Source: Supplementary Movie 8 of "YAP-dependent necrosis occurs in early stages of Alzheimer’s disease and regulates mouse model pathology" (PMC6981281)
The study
The authors use mouse models, human brain tissue and neurons made from human iPS cells to study neurons in Alzheimer's disease. They also test two treatments, sphingosine-1-phosphate (S1P) and a viral vector carrying YAPdeltaC.

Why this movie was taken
It is the untreated heterozygous mutant case in a set comparing normal, heterozygous and homozygous neurons, with and without treatment. The iPS cells carry the APP KM670/671NL mutation on one allele, introduced by genome editing into a normal line, so the lines share one background. Red: ER-Tracker Red, staining the endoplasmic reticulum (ER). Green: BTA1, staining intracellular amyloid beta; red and green overlap looks yellow. The grey background appears to be a transmitted-light image (not stated). Single panel. Live imaging at ×60; the methods give one image every 30 min for 48 h, but the file has 44 frames and no printed clock, so the exact span is unsure. No scale bar.

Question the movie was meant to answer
How do the ER, the amyloid beta signal and the shape of untreated heterozygous mutant neurons behave over time?

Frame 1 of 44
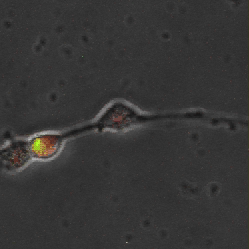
These human neurons carry the Swedish APP mutation on one allele, so the cells make both normal and mutant APP. APP is folded in the ER and passes through the secretory pathway, where beta- and then gamma-secretase can cut it to release amyloid beta. In other work, this mutation makes APP a better beta-secretase substrate and so raises amyloid beta output. The ER also stores calcium and supplies membrane and protein to the soma and neurites, so the movie asks whether ER form, intracellular amyloid and cell shape change together without treatment.

At the start, three cell bodies lie along one strand of neurites, and they differ sharply despite sharing a genotype. The rounded middle cell is strongly stained by ER-Tracker, with BTA1 concentrated on the side facing its left-hand neighbour and overlapping the ER signal there. That fits amyloid in or near the ER, though at this resolution it could sit in neighbouring endosomes or lysosomes. The tapered neuron to its right is still spread and bipolar, with weak, central ER staining, little BTA1 and a long process bearing swellings. The left-hand cell is similarly dim. The middle cell's compact shape may mean early stress or just weak adhesion; all three outlines look intact.

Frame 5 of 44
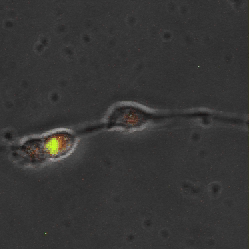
The middle neuron concentrates BTA1 and ER-Tracker together at one side of its soma: over about two hours, if the stated interval holds, the BTA1 patch at the pole grows to roughly two and a half times its area. ER-Tracker at first fills most of the soma fairly evenly. By frame 5 about half of its signal lies within the BTA1 mass, where it is about twice as strong as in the remaining ER beside it, while the cell's total ER signal hardly changes. This fits amyloid building up in or against a dense part of the ER, though cell rotation or some BTA1 light leaking into the ER channel could contribute. The outline stays intact, so the cell has not ruptured.

The left and middle somata also move together toward the tapered neuron, mostly in the last step, and the tapered neuron shifts the same way while its rear rounds up. Debris barely moves, so this is probably neurite tension or migration rather than stage drift. The process between them fades where it meets the middle cell, probably by thinning or lifting out of focus; a break is not shown. The tapered neuron still has little BTA1.

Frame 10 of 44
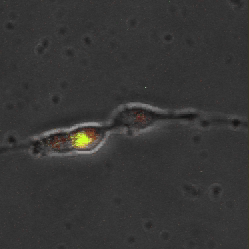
The left and middle neurons are travelling together along the shared process toward the tapered neuron, closing most of the gap in repeated steps, the first the longest. The linking process shortens but stays continuous, so its earlier fading was probably not a break. The pair stretches into a common spindle, trailing a thin process behind it. This fits either actomyosin- and microtubule-driven soma movement along the neurite or a contracting process reeling the cells in; the movie cannot separate these. Either way, the middle neuron is still mechanically active despite its amyloid load, which argues against its rounding being early death.

Inside it, the BTA1 mass flickers in brightness and area without clear further growth. ER-Tracker remains strongest within that mass, with a weaker cap on the side facing the tapered neuron, so the joint concentration of the two signals has largely held. The tapered neuron's ER signal rises briefly, then ends weak and compact, without sustained BTA1 accumulation; focus may contribute. Its distal process still carries swellings, one of them now nearer the soma.

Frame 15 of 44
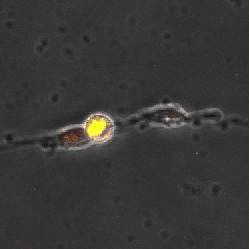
The middle neuron abruptly loses its spindle shape and rounds up, suggesting failing adhesion and cortical contraction, possibly the start of death. It advances only slightly until frame 14, then within one step becomes a sphere with a sharp bright edge, shifted toward the tapered neuron. Its dyes stay inside, so rupture is not shown. The change inside the cell comes first: at frame 13 the BTA1 mass widens by about half and ER-Tracker rises within it, two frames before rounding, so thickening of the cell cannot be the whole cause. The left neuron's ER signal also rises then, however, so focus or dye uptake could contribute, and new amyloid is not proven.

The tapered neuron changes one step before the rounding: it jumps away from the pair, reopening the gap, and its smooth soma becomes narrow and irregular with clear internal spaces. The linking process stretches, then looks thin and beaded, while the distal process ahead of the soma kinks as if slack. That is what would be expected if the soma were released behind and pulled forward by tension in the distal process. Lost tension or attachment probably links its jump to the middle cell's rounding. The tapered cell distorts with little BTA1, so visible amyloid load alone does not predict damage. My earlier argument against early death in the middle neuron is now weaker.

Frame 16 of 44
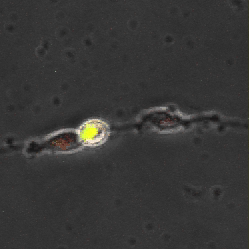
The chain of neurons has reversed direction: the left neuron retreats from the tapered cell, its rear end extending back along the trailing process, and the rounded middle neuron follows a shorter distance. The tapered neuron shifts slightly the same way. Their movement relative to debris exceeds the small stage drift, so tension probably now pulls along the trailing process. The link to the tapered neuron is a straighter, continuous dark strand, making a break at frame 15 unlikely.

The tapered soma regains a smooth oval outline and its clear internal spaces are no longer evident, so its distortion was at least partly reversible, perhaps mechanical.

The middle neuron stays round with an intact edge. Its dense mass shrinks toward the left neuron, and ER-Tracker there weakens slightly relative to BTA1. Even so, about 70% of the cell's ER signal still lies within the BTA1 mass, so the two remain packed together; the earlier brightening has eased, but the concentration has not. Rotation or focus could contribute.

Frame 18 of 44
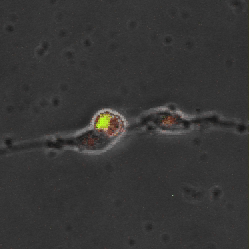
The left neuron surges back toward the tapered cell, so the reversal in the previous note was brief. After lengthening almost in place at frame 17, its soma jumps forward in one step and tucks against the flank of the middle neuron, drawing its rear into a long trailing process. It travels farther than the middle cell, while the tapered soma hardly moves, so passive towing by the middle cell is unlikely to explain all of this. Stop-and-go movement is typical of migrating neurons, where the soma is moved in bursts by actomyosin and microtubule motors; sudden release of rear adhesion could look similar.

The middle neuron stays round but loses much of its bright edge, probably settling or flattening slightly, which argues against steady progress toward death. Its BTA1 mass becomes more compact, and a weaker ER-Tracker zone spreads through the rest of the soma. ER-Tracker is still more than twice as strong inside the BTA1 mass as outside it, so the amyloid remains associated with a dense part of the ER while thinner ER becomes visible elsewhere; rotation or focus could contribute. The tapered neuron's ER signal rises modestly, without a comparable BTA1 mass.

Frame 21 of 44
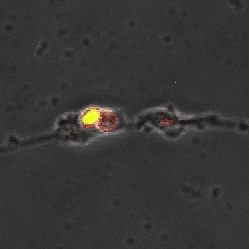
The middle neuron's ER expands as the cell changes from a single sphere into two abutting lobes. One lobe holds the BTA1 mass, where ER-Tracker is still strongest; the other is a rounded, ER-Tracker-rich body facing the tapered cell. The split appears at frame 19, when the ER-stained area outside the BTA1 mass nearly doubles, and both the lobes and most of that gain persist as they swing into line with the strand, so focus flicker is an unlikely cause. By frame 21 ER-Tracker outlines the second lobe around a patchier interior. This could be a ballooning ER compartment, as described in other work on dying neurons (PMC5341362), but ER around a nucleus, a large bleb or a second overlapping cell would look similar. The lobe does not clearly enlarge after it forms, so progressive swelling is unproven. The new shape weakens my argument against progress toward death.

The left soma slides back along its trailing process and becomes irregular and granular, with only brief, faint BTA1 speckling. The tapered neuron gains a rounded bulge on its flank, faint at frame 20 and clear at 21, with almost no ER-Tracker inside it. It is possibly a bleb, and it forms without a comparable BTA1 mass.

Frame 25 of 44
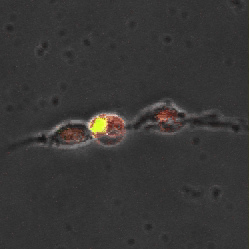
The middle neuron is probably swelling: a pale compartment opens beside its ER-rich lobe at frame 22, persists, and by frame 25 occupies much of the lower soma. ER-Tracker traces its thin margin but is weak inside, while the BTA1 mass stays compact at the opposite pole. This strengthens the ER-ballooning reading I left unproven, since a dilating ER cisterna would have a stained membrane around a dilute lumen. A fluid-filled bleb with ER in its rim, or a rotating cell, could look similar. The outline remains intact, so rupture is not shown.

The tapered neuron's flank bulge gains ER-Tracker staining along its edge and inside by frames 24 and 25, so it is not simply an ER-free bleb. Its soma arches, still without a BTA1 mass, so such bulging does not require heavy visible amyloid.

The left neuron pulls back from the middle cell's flank and becomes a smooth oval with more ER signal; a BTA1 spot at frame 24 largely fades. Its earlier irregularity was therefore at least partly reversible.

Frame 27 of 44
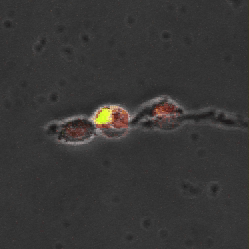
The left neuron gives up its rear anchorage: its long trailing process thins at frame 26, and by frame 27 only a short stub ending in a dark knob remains, while the soma advances toward the middle cell. Loss of rear adhesion followed by actomyosin retraction probably explains this. Normal migration and neurite withdrawal under stress would look alike here, and a severed or defocused remnant cannot be excluded. The middle neuron also moves toward the tapered cell, whose soma barely shifts.

In the tapered neuron, the strongest ER-Tracker signal gathers into a compact mass on the side away from the flank bulge, and the bulge looks paler and patchier beneath it. It still holds ER staining at frame 27, so the ER gained in the previous note has thinned rather than left. The bulge begins to resemble the middle neuron's pale compartment, although BTA1 remains scarce; fluid-filled blebs or dilated ER could explain both.

The middle neuron's compartment persists but does not enlarge further, so continuing swelling is not supported over this interval. Its BTA1 mass dims and recovers without net growth, and its outline remains intact.

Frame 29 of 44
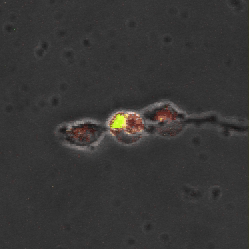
The middle neuron closes most of the remaining gap to the tapered cell in a burst, almost all of it in the last step, and ends against that cell's rear process. The tapered soma hardly moves. The left neuron follows a shorter distance, so it separates from the middle cell and becomes pointed on that side, with a short dark link between them. Its rear knob is now drawn close to the soma, consistent with the retraction already under way. The middle cell therefore probably pulls itself or is pulled from ahead, rather than being pushed from behind.

Its pale compartment travels with it, looks larger at frame 28 but not at 29, and so shows no sustained swelling. The ER-rich lobe becomes rounder and more mottled, with overlapping dye signal at its margin, perhaps from ER rearrangement or rotation. The BTA1 mass ends slightly smaller, within its earlier flicker.

At frame 28 the tapered neuron's bulge loses most of its internal ER-Tracker and becomes a rounded pale compartment with a faintly stained margin beneath a compact ER mass, so its ER content was temporary. This fits fluid entering a bleb or a dilating ER space. A small BTA1 spot appears beside its ER; one frame cannot establish accumulation.

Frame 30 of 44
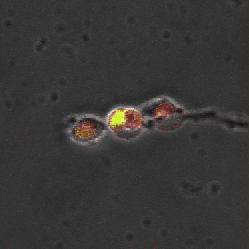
The left neuron finishes drawing in its rear and rounds up, and its BTA1 signal now appears across much of its ER-rich centre, strongest toward the rear. The rear edge and its dark knob advance while the front holds its place beside the middle cell, so the soma shortens rather than migrates. Cortical actomyosin contraction after loss of rear anchorage probably explains this. The amyloid signal is broader than this cell's earlier brief speckling, but rounding thickens the cell and its ER-Tracker signal also rises, so accumulation needs to persist to be convincing. It is still diffuse, unlike the middle neuron's compact mass.

The middle and tapered neurons stay in place once stage drift is allowed for, so the middle cell's burst has stopped. Its BTA1 mass and pale compartment are little changed, again without progressive swelling or rupture. The tapered neuron's bulge keeps its ER-stained margin and pale interior, and its BTA1 spot remains only faint.

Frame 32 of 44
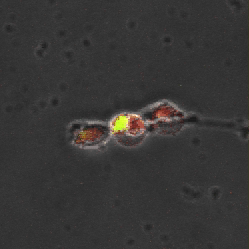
The left neuron loosens its rounded shape: over two frames its soma lengthens and becomes angular, while its ER draws out along the strand axis. Its rounding was therefore at least partly reversible, probably through relaxing cortical contraction or renewed adhesion and traction. A small pale protrusion on its lower flank at frame 32 may be a bleb, so shape change under stress is also possible. BTA1 persists here across three frames, longer than the earlier speckling, but it narrows toward the rear and does not intensify, so progressive accumulation is still not shown.

The tapered neuron's distal process loses its kink at frame 32. The thick dark segment becomes a swelling near the soma followed by a thin, straight strand, which suggests tension or redistribution of contents along the neurite. In the same frame a dark strip begins to form across the top of its pale bulge, perhaps dense cytoplasm entering beside it. The faint BTA1 spot largely disappears, arguing against accumulation.

The middle neuron edges slightly forward after allowing for drift. Its BTA1 mass and mottled ER lobe stay within their earlier fluctuation, but its pale compartment is now about a quarter deeper than when it was first established. That suggests slow swelling, although rotation could contribute; there is no rupture.

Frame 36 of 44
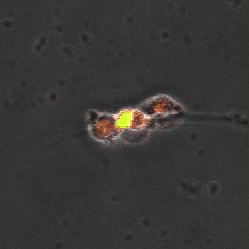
The left neuron resumes its advance and packs against the middle cell while rounding up again, so its loosening in the previous note did not last. Its rear travels farther than its front over successive frames, and its stretched ER gathers into a compact ball. Renewed cortical contraction with rear retraction fits this, whether from migration or stress. The small protrusion seen earlier is gone by frame 33, so it was transient.

BTA1 in this cell stays as a rearward patch through frame 35, then falls to a low level at frame 36 while ER-Tracker stays strong. One dim frame does not show clearance, and it gives no sign of amyloid spreading through the ER.

The middle neuron edges forward. Its BTA1 mass meets the ER lobe more broadly at frame 36, and its pale compartment deepens to about a third more than when it formed, with a thin margin and no rupture. This supports slow ballooning, though rotation could add to it. The tapered neuron's bulge behaves oppositely: the dark strip widens across it and the pale part becomes shallower, suggesting partial resorption or compression, and the swelling at its process base disappears. Such reversibility argues against steadily progressive ballooning there.

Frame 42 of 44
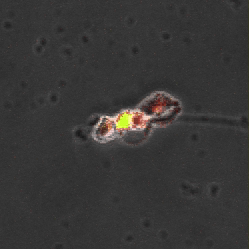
The left neuron collapses abruptly, probably the start of cell death. Through frame 41 it keeps a full soma, with small dark fragments at its rear in the later frames. At frame 42 it shrinks within one step to a small, bright-edged body, loses about a third of its ER-Tracker signal and leaves dark material where its rear had been. Condensation with shed fragments, or rupture of a swollen region, would fit; forceful rear retraction is less likely to explain the ER loss, but one frame cannot establish death. Before this, BTA1 forms a patch on the side facing the middle cell, the brightest this cell has shown, peaking at frames 39 and 40 and then fading. Collapse thus follows the cell's own amyloid peak by about an hour, which is suggestive but a single case.

The middle neuron keeps its compact BTA1 mass and its pale, thin-margined compartment, now without clear further enlargement, so the cell with the most amyloid has not collapsed. The tapered neuron's pale bulge continues to shrink: a bright cleft opens alongside its ER, the dark strip thickens along that flank, and by frame 42 only a narrow pale rim lies outside it. The soma rounds and loses its pointed front. This looks like resorption or displacement of the compartment rather than swelling. Its BTA1 spot is again transient.

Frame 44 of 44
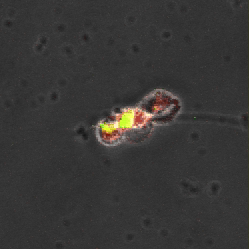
The left neuron does not simply fade after its collapse: ER-Tracker signal returns, and BTA1 reappears as a compact patch on its upper side at frame 43, then broadens over the ER at frame 44. The soma stays small and round with an intact edge, while the dark material stays behind. The low ER signal at frame 42 was therefore temporary, but the contraction was not reversed, so death is neither shown nor excluded; retained dye alone does not prove a living cell. Dye-bearing organelles packed into a contracted soma, or its rotation, could raise both signals. The patch is stronger than any earlier one in this cell, but two frames cannot prove new amyloid.

The middle neuron's BTA1 mass overlaps ER more broadly. Its pale compartment keeps its size, and its ER-stained rim stays faint and variable, as before. The tapered neuron rounds slightly, retaining its bright cleft and dark strip, and its pale bulge has almost gone; it shows only a small BTA1 spot.

The movie ends without clear rupture. ER and shape disturbances recur in all three cells, and their timing tracks visible amyloid only partly: the most loaded cell keeps the lasting compartment, but the tapered cell also distorts and bulges with little BTA1.

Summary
APP is folded in the ER, then cut to release amyloid beta as it moves through secretory and endosomal membranes. In other work, the Swedish mutation raises that output, and accumulation of intracellular amyloid in APP-mutant human neurons was reported to be followed by abnormal ER expansion and necrotic rupture (PMC8251586). At 30 min per frame the movie spans about 21.5 h, but the interval is unsure.

The middle neuron starts with BTA1 at one pole. The signal becomes a compact mass by frame 5 (about 2 h) and persists, with ER-Tracker strongest inside it. The cell rounds abruptly at frame 15 (7 h), and its ER-stained area outside the mass nearly doubles as it splits into two lobes at frame 19 (9 h). A pale, thin-margined compartment opens at frame 22 (10.5 h) and lasts to the end. The tapered neuron jumps and distorts at frame 14 (6.5 h), then bulges from frames 20–21 (9.5–10 h) with little BTA1. The left neuron advances in bursts, loses its rear process at frames 26–27 (12.5–13 h), shrinks at frame 42 (20.5 h) and then regains dye signal without regaining its size. ER-Tracker signal ends higher in all three cells than at the start. The cells, at first strung along a process, end as a clump, probably through neurite tension, migration or both, without visible rupture.

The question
The movie answers this partly. ER distribution and cell shape become abnormal in all three neurons. The middle compartment deepens slowly, by about a third between frames 22–27 and 33–44, so ER ballooning is plausible, but rotation could contribute and rupture is not shown. The tapered cell's bulge is pale and round at frames 28–31, then shrinks and has almost gone by 44. BTA1 stays concentrated in the middle cell (5–44), fluctuates in the left cell, with patches at 39–40 and strongest at 43–44, and remains scarce in the tapered cell. Amyloid load predicts damage only partly: the most loaded cell rounds first and keeps the lasting compartment, and the left cell collapses soon after its own patch at 39–40, but the tapered cell distorts with little BTA1. In the normal-neuron movie of the same set, ER stays spread around dark nuclei and no such compartment opens; in the homozygous movie a similar pale compartment persists beside a soma whose neurite beads. With three cells here and few cells in each comparison, a mutation effect is suggested, not shown.

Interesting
1. In the middle neuron, BTA1 coincides with the densest ER-Tracker signal but stays out of the pale compartment (frames 22–44). Amyloid may collect in or against packed ER while another part dilates. I am fairly sure of the pattern, but unsure of either organelle's identity, since BTA1 light could leak into the ER channel and the mass is partly saturated. Confocal imaging with single-dye controls, LAMP1, a luminal ER reporter and a nuclear marker, followed by electron microscopy, would test this.

2. The tapered neuron forms a pale bulge with little BTA1 and then loses most of it under a widening dark strip (frames 32–44), while the amyloid-rich cell's compartment slowly grows. Volume or ER stress may not need heavy visible amyloid, but may last longer with it; focus or rotation could contribute. Confidence is moderate. Three-dimensional imaging, soluble amyloid assays and beta-secretase inhibition would help.

3. The left neuron's stronger BTA1 patches appear beside the amyloid-rich cell, facing it at 39–40 and on its upper side at 43–44. Transfer between cells is possible, but the cell concentrating its own amyloid is at least as likely. Confidence is low. Co-culturing mutant cells with labelled APP-knockout neurons would separate these.

